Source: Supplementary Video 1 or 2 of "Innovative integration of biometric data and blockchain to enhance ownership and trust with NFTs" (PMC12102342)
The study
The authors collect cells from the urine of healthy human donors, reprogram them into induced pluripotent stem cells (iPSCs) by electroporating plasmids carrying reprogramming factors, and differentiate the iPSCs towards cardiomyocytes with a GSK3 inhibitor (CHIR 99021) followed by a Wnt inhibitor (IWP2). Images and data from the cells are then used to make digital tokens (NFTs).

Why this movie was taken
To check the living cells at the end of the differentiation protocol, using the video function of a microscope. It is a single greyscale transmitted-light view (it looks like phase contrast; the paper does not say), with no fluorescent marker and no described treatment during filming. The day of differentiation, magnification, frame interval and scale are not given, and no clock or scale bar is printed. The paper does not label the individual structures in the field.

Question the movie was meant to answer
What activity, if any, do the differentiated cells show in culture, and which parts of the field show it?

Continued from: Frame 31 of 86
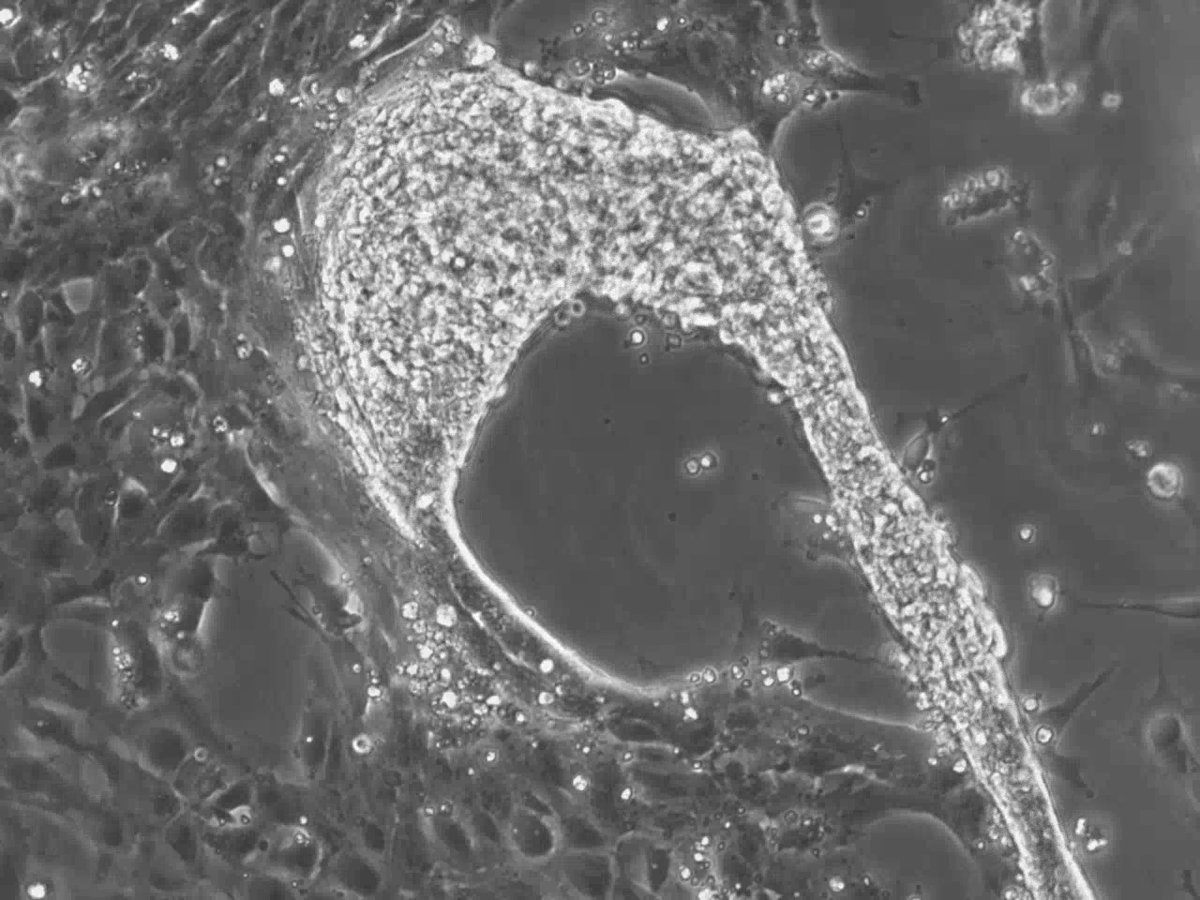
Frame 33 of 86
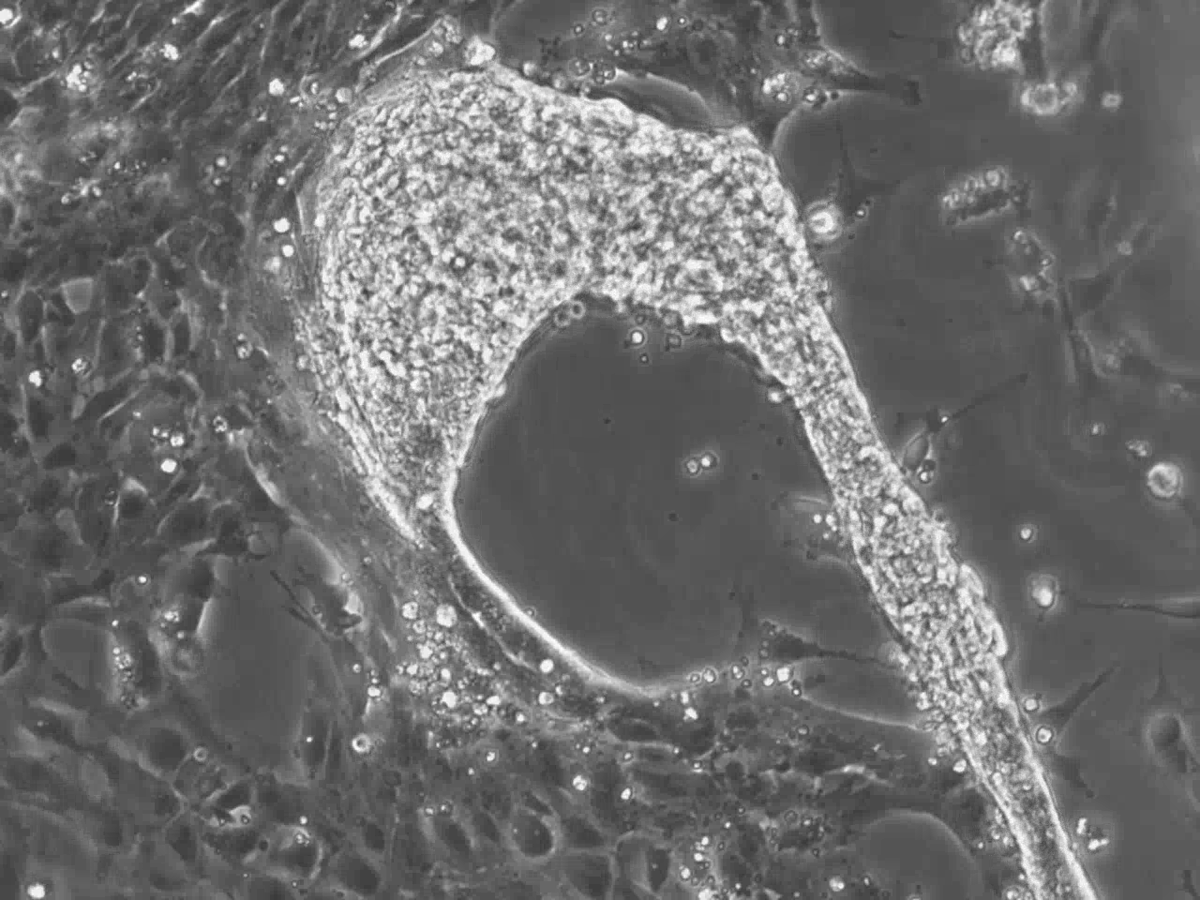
The strand finishes most of its recoil from the second contraction. The round body on the shoulder's outer flank moves outward again, more in the first step than in the second, and by frame 33 it is practically back where it rested before the beat. The outer corner lifts too, and the corner, crest and inner margin are within about a tenth of their displacement of rest. The middle of the cable lags: its own very small displacement has recovered only about a third. The flat cells hold still.

The slowing recoil would fit elastic tissue being released as cross-bridges detach, with less stored tension left to drive each further movement. As in the first cycle, the return takes about four frames from peak, a little longer than the pull, which is typical of a twitch in cardiomyocytes. The lagging mid-cable may be softer or more viscous tissue that is only carried along, but that is a guess.

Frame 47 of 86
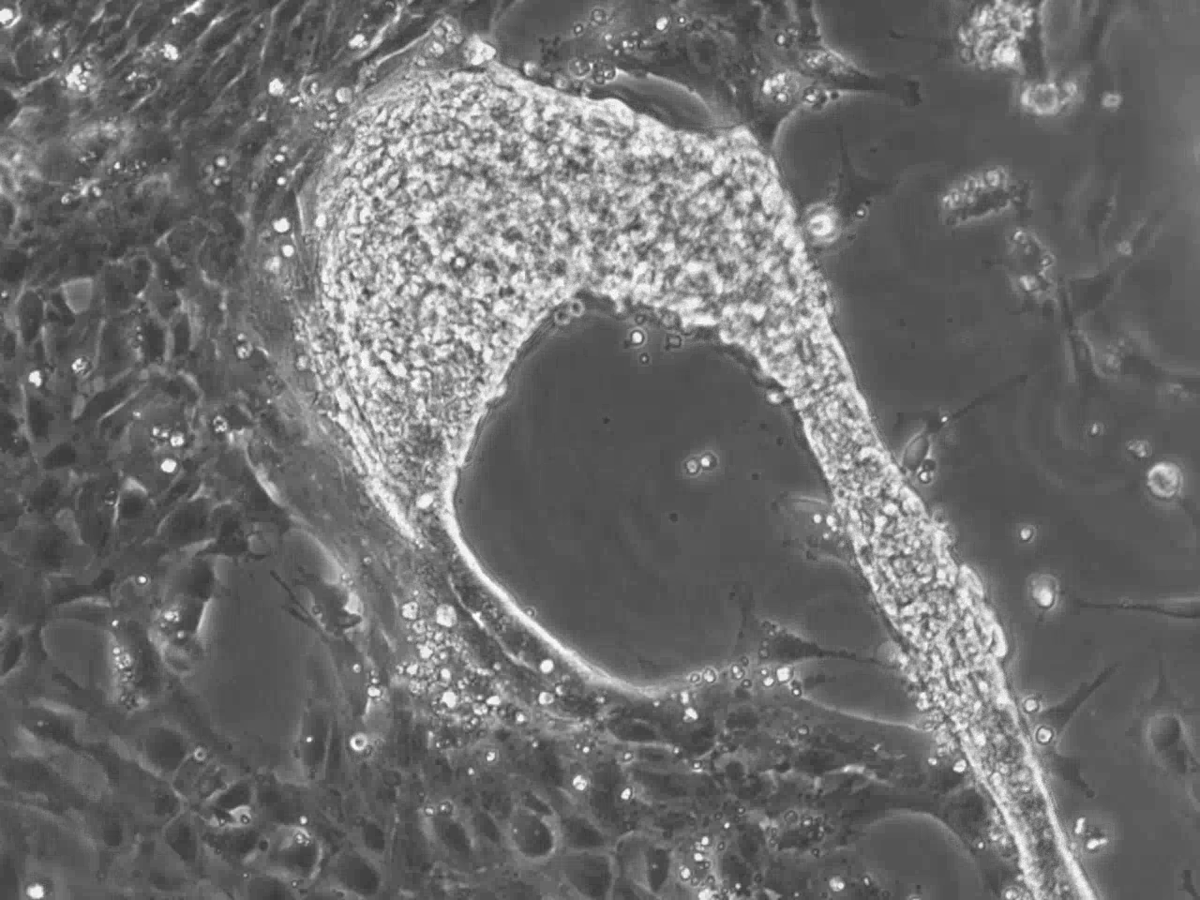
The shoulder finishes recoiling, rests, and then begins a third contraction in much the same place, so the beating now looks rhythmic. The round body on its outer flank settles by about frame 38 and holds there through frame 45. By frame 47 the body and outer margin have edged inward toward the mass, and the grain across the shoulder and upper cable has smeared, as at the two earlier onsets. The free pair in the clearing and the flat cells stay still.

Onsets near frames 7, 27 and 47 give two intervals of roughly 20 frames, within the sampling uncertainty. That regularity favours a single dominant pacemaker region, probably driving its neighbours through gap junctions, over cells twitching independently. In immature iPSC-cardiomyocytes, funny current and spontaneous calcium release can set such an interval, but neither the mechanism nor the pacemaker's location is visible here. With no frame interval, the rate in beats per minute remains unknown.

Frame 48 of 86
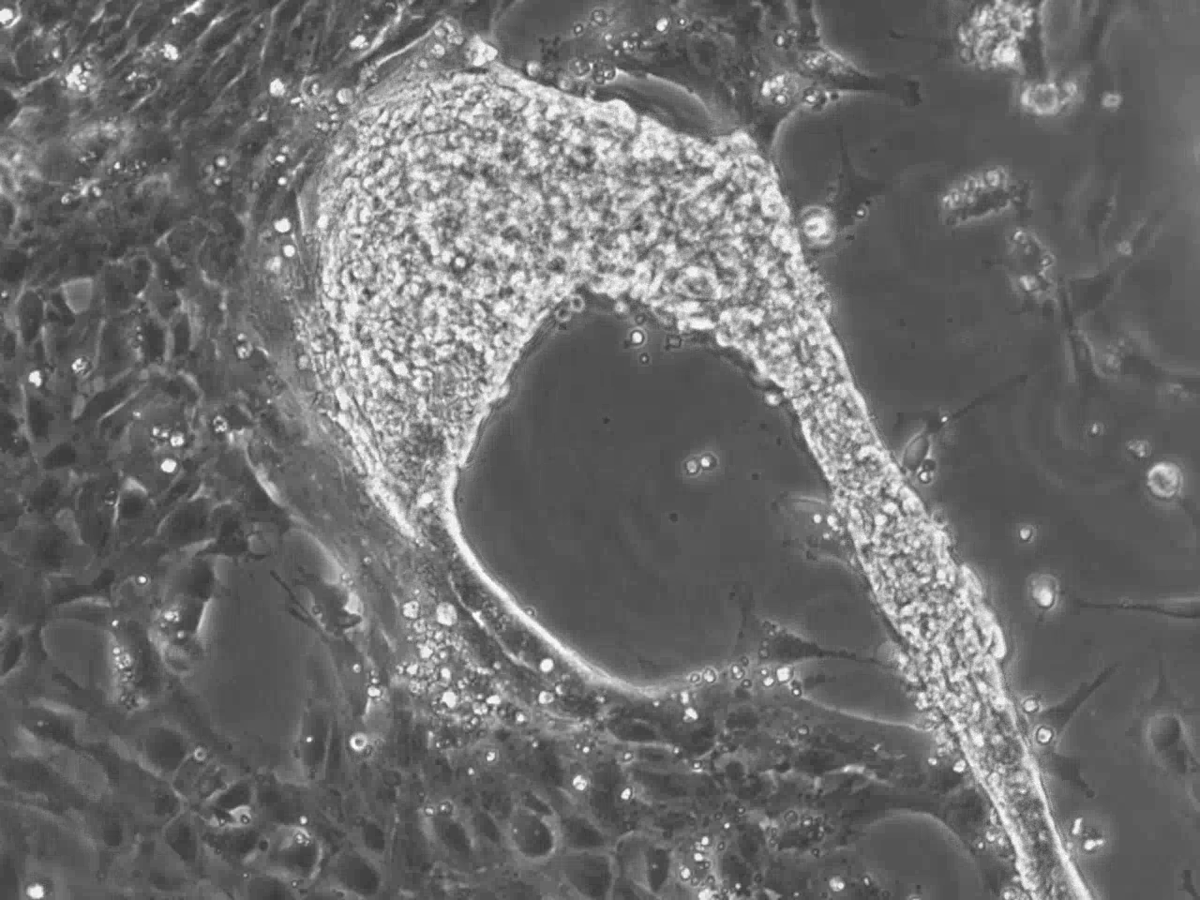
The strand deepens its third contraction and is already close to full shortening. The round body on the shoulder's outer flank moves further in and down, the outer corner lowers, and the small body on the inner margin at the top of the cable swings into the clearing by about half as much. The crest of the arch rises away from the clearing by about two-thirds of the round body's travel, and the small bodies beside the far flank edge toward the mass. A bright body deep in the mass hardly moves.

Each of these motions matches the second beat at the same phase. The shoulder, crest and far flank therefore converge on a nearly still interior, as electrically coupled cardiomyocyte-like cells would make them do if excited nearly together. The lower cable also sways, while its middle hardly shifts, so the cable bends more than it is drawn along. Passive pull at the edges remains possible.

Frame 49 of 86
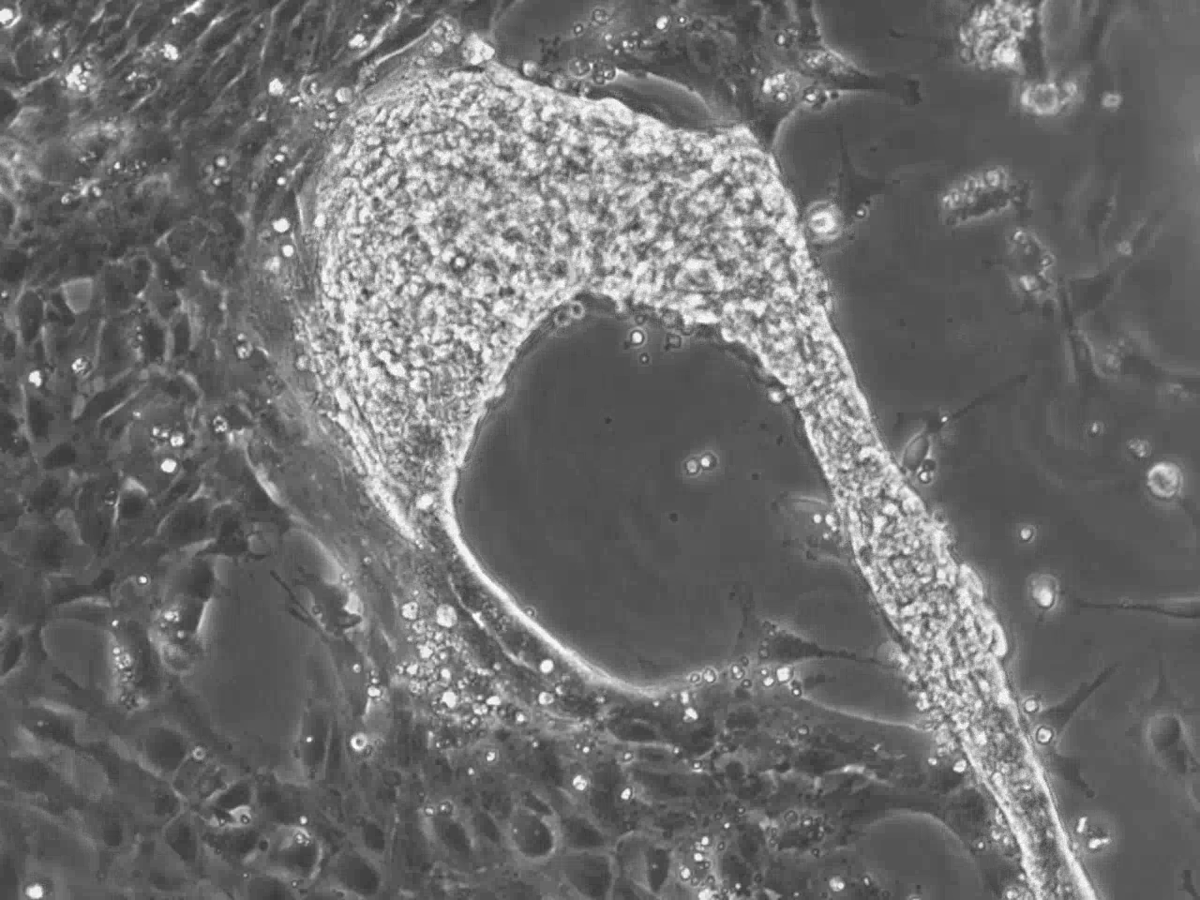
The strand is back at rest in a single step, with no visible recoil between. The round body on the shoulder's flank, the crest of the arch, the far flank and the lower cable all lie practically where they lay before the third beat, although each earlier recoil from peak took four frames or more. The middle of the cable, which recovers slowly, has also lost most of its displacement.

Tissue is unlikely to have relaxed this abruptly. Loose bodies outside the strand, which otherwise drift slowly, jump in the same step by about as much as they usually move over several frames, so the recording has probably skipped part of this beat. The small displacement left in the slow-recovering parts matches that seen about 11 frames after onset in the earlier beats, which suggests that roughly eight or nine frames are missing. The third relaxation therefore happened but was not filmed, and it says nothing about twitch length or about which part releases first.

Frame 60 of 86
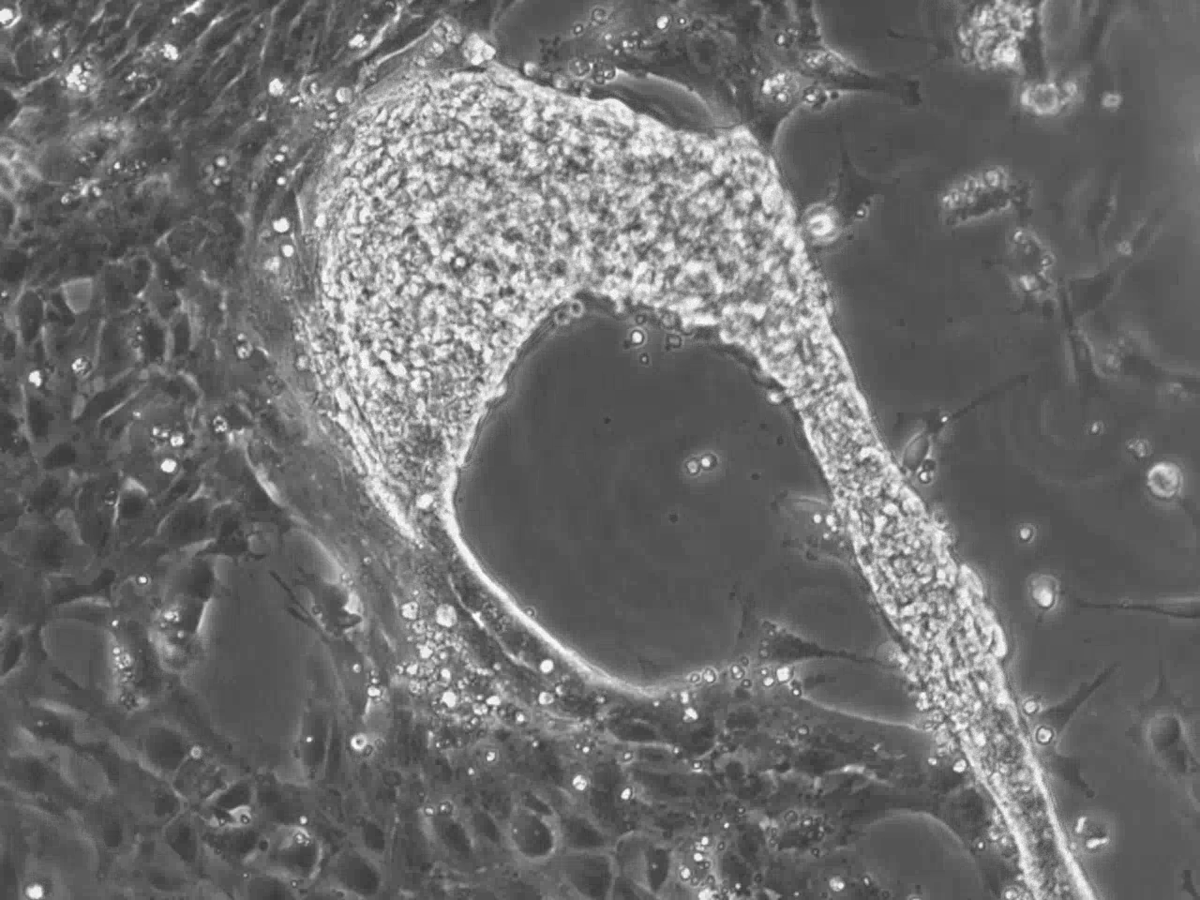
The strand rests and then begins a fourth contraction. The round body on the shoulder's outer flank is already at its resting place when the interval starts and stays there through frame 59, while the middle of the cable creeps back the last small distance. By frame 60 the body has moved in and down, the outer corner has dropped, the crest of the arch has begun to lift, and the grain of the shoulder and upper cable has smeared, as at earlier onsets. The flat cells hold still.

This onset comes 13 frames after the third by frame count, against 20 before. With the eight or nine frames probably missing in the third beat added back, the true interval is about 20 to 22 frames. The short count is therefore no evidence of an early or ectopic beat, and the rhythm still looks steady. The same tissue moving in the same directions suggests that the same pacemaker region is still driving it.

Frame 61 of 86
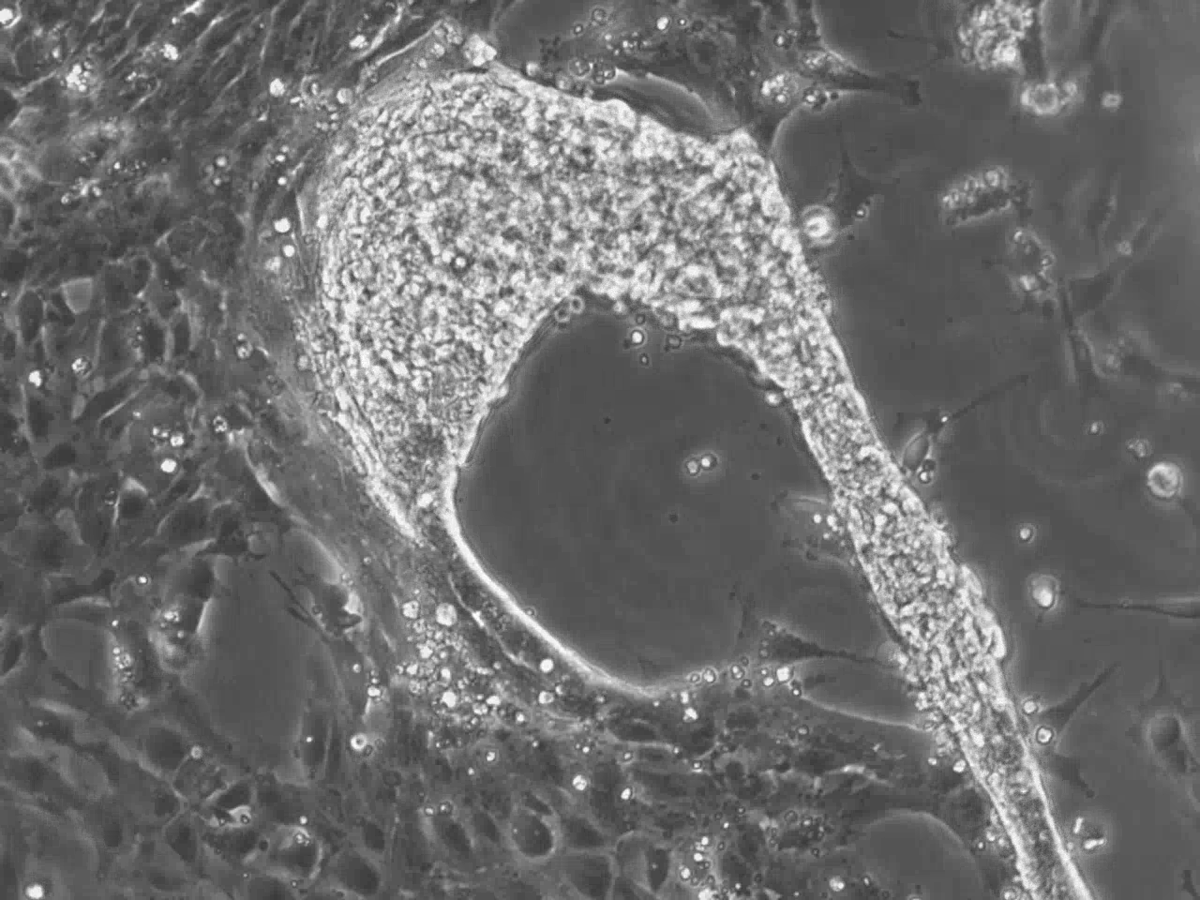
The broad mass keeps shortening in its fourth contraction, and its edges draw together from several sides. The round body on the shoulder's outer flank moves further in and down, and the small body at the top of the cable swings into the clearing by about half as much. On the opposite flank, two small bodies edge toward the mass, and the attached bodies at the crest of the arch lift clearly. The free body below the crest and a bright body deep in the mass stay nearly put.

Far-flank motion has now repeated at this phase in every beat, so it is not flicker. Pull converging around a nearly still interior fits contractile cells activated almost together, probably through gap junctions. The convergence is uneven: the shoulder and its junction with the mass close up, while the far half mostly travels toward them. The force may therefore come mainly from the shoulder end, with the far side partly dragged.

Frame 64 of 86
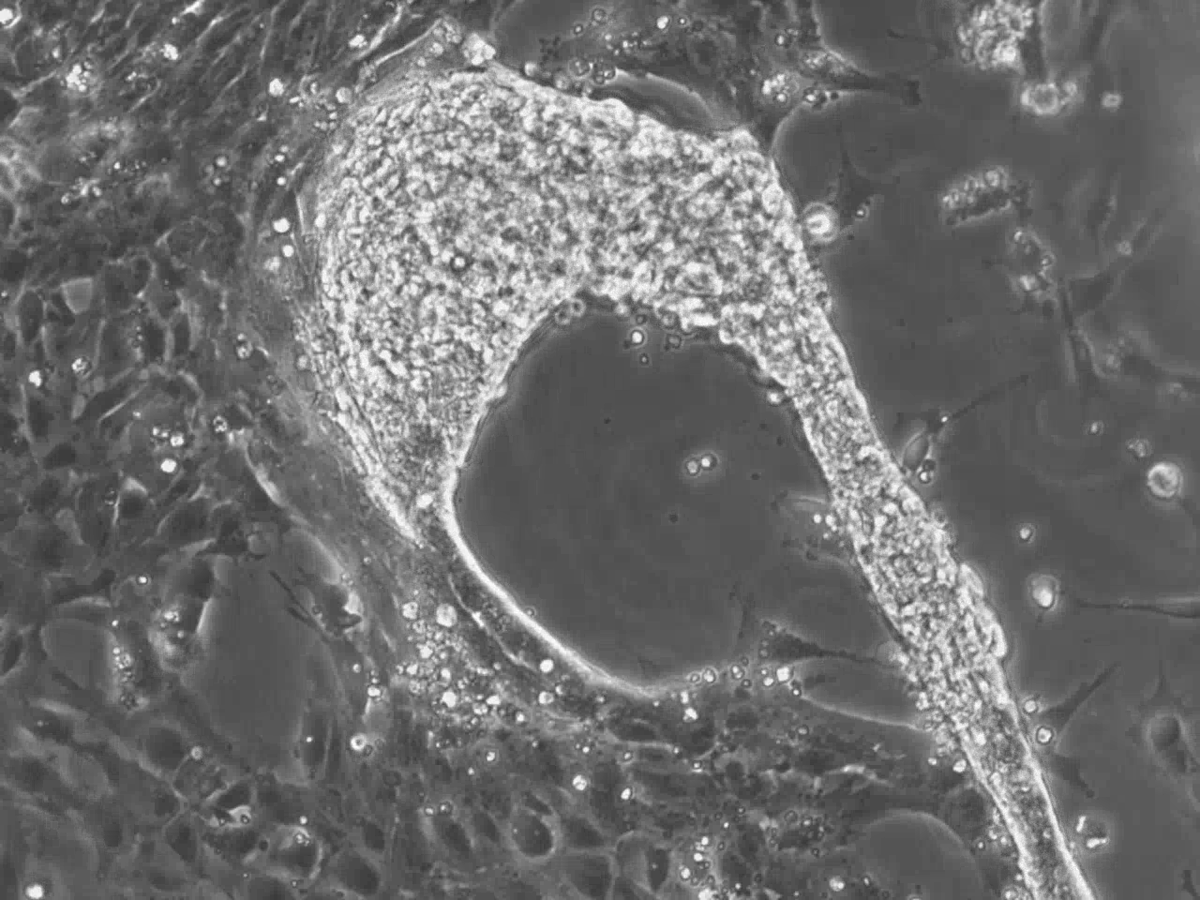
The strand reaches the peak of its fourth contraction at frame 62 and begins to relax. By frame 64 the round body on the shoulder's outer flank has recovered about half of its displacement, moving out and up, and the small body on the inner margin at the top of the cable has recovered a similar share of its smaller shift. The crest of the arch sinks by rather more than half, and the small bodies on the far flank have moved most of the way back. Release is therefore shared across the mass, and the crest and far flank run slightly ahead of the shoulder.

Pull, brief peak and recoil again take only a few frames, as in the first two beats. So constant a twitch would fit a stereotyped action potential and calcium transient, both unseen here. An earlier return at the crest and far flank could mean that cells there relax sooner, or that these parts are only dragged and follow the shoulder unevenly; motion alone cannot separate them.

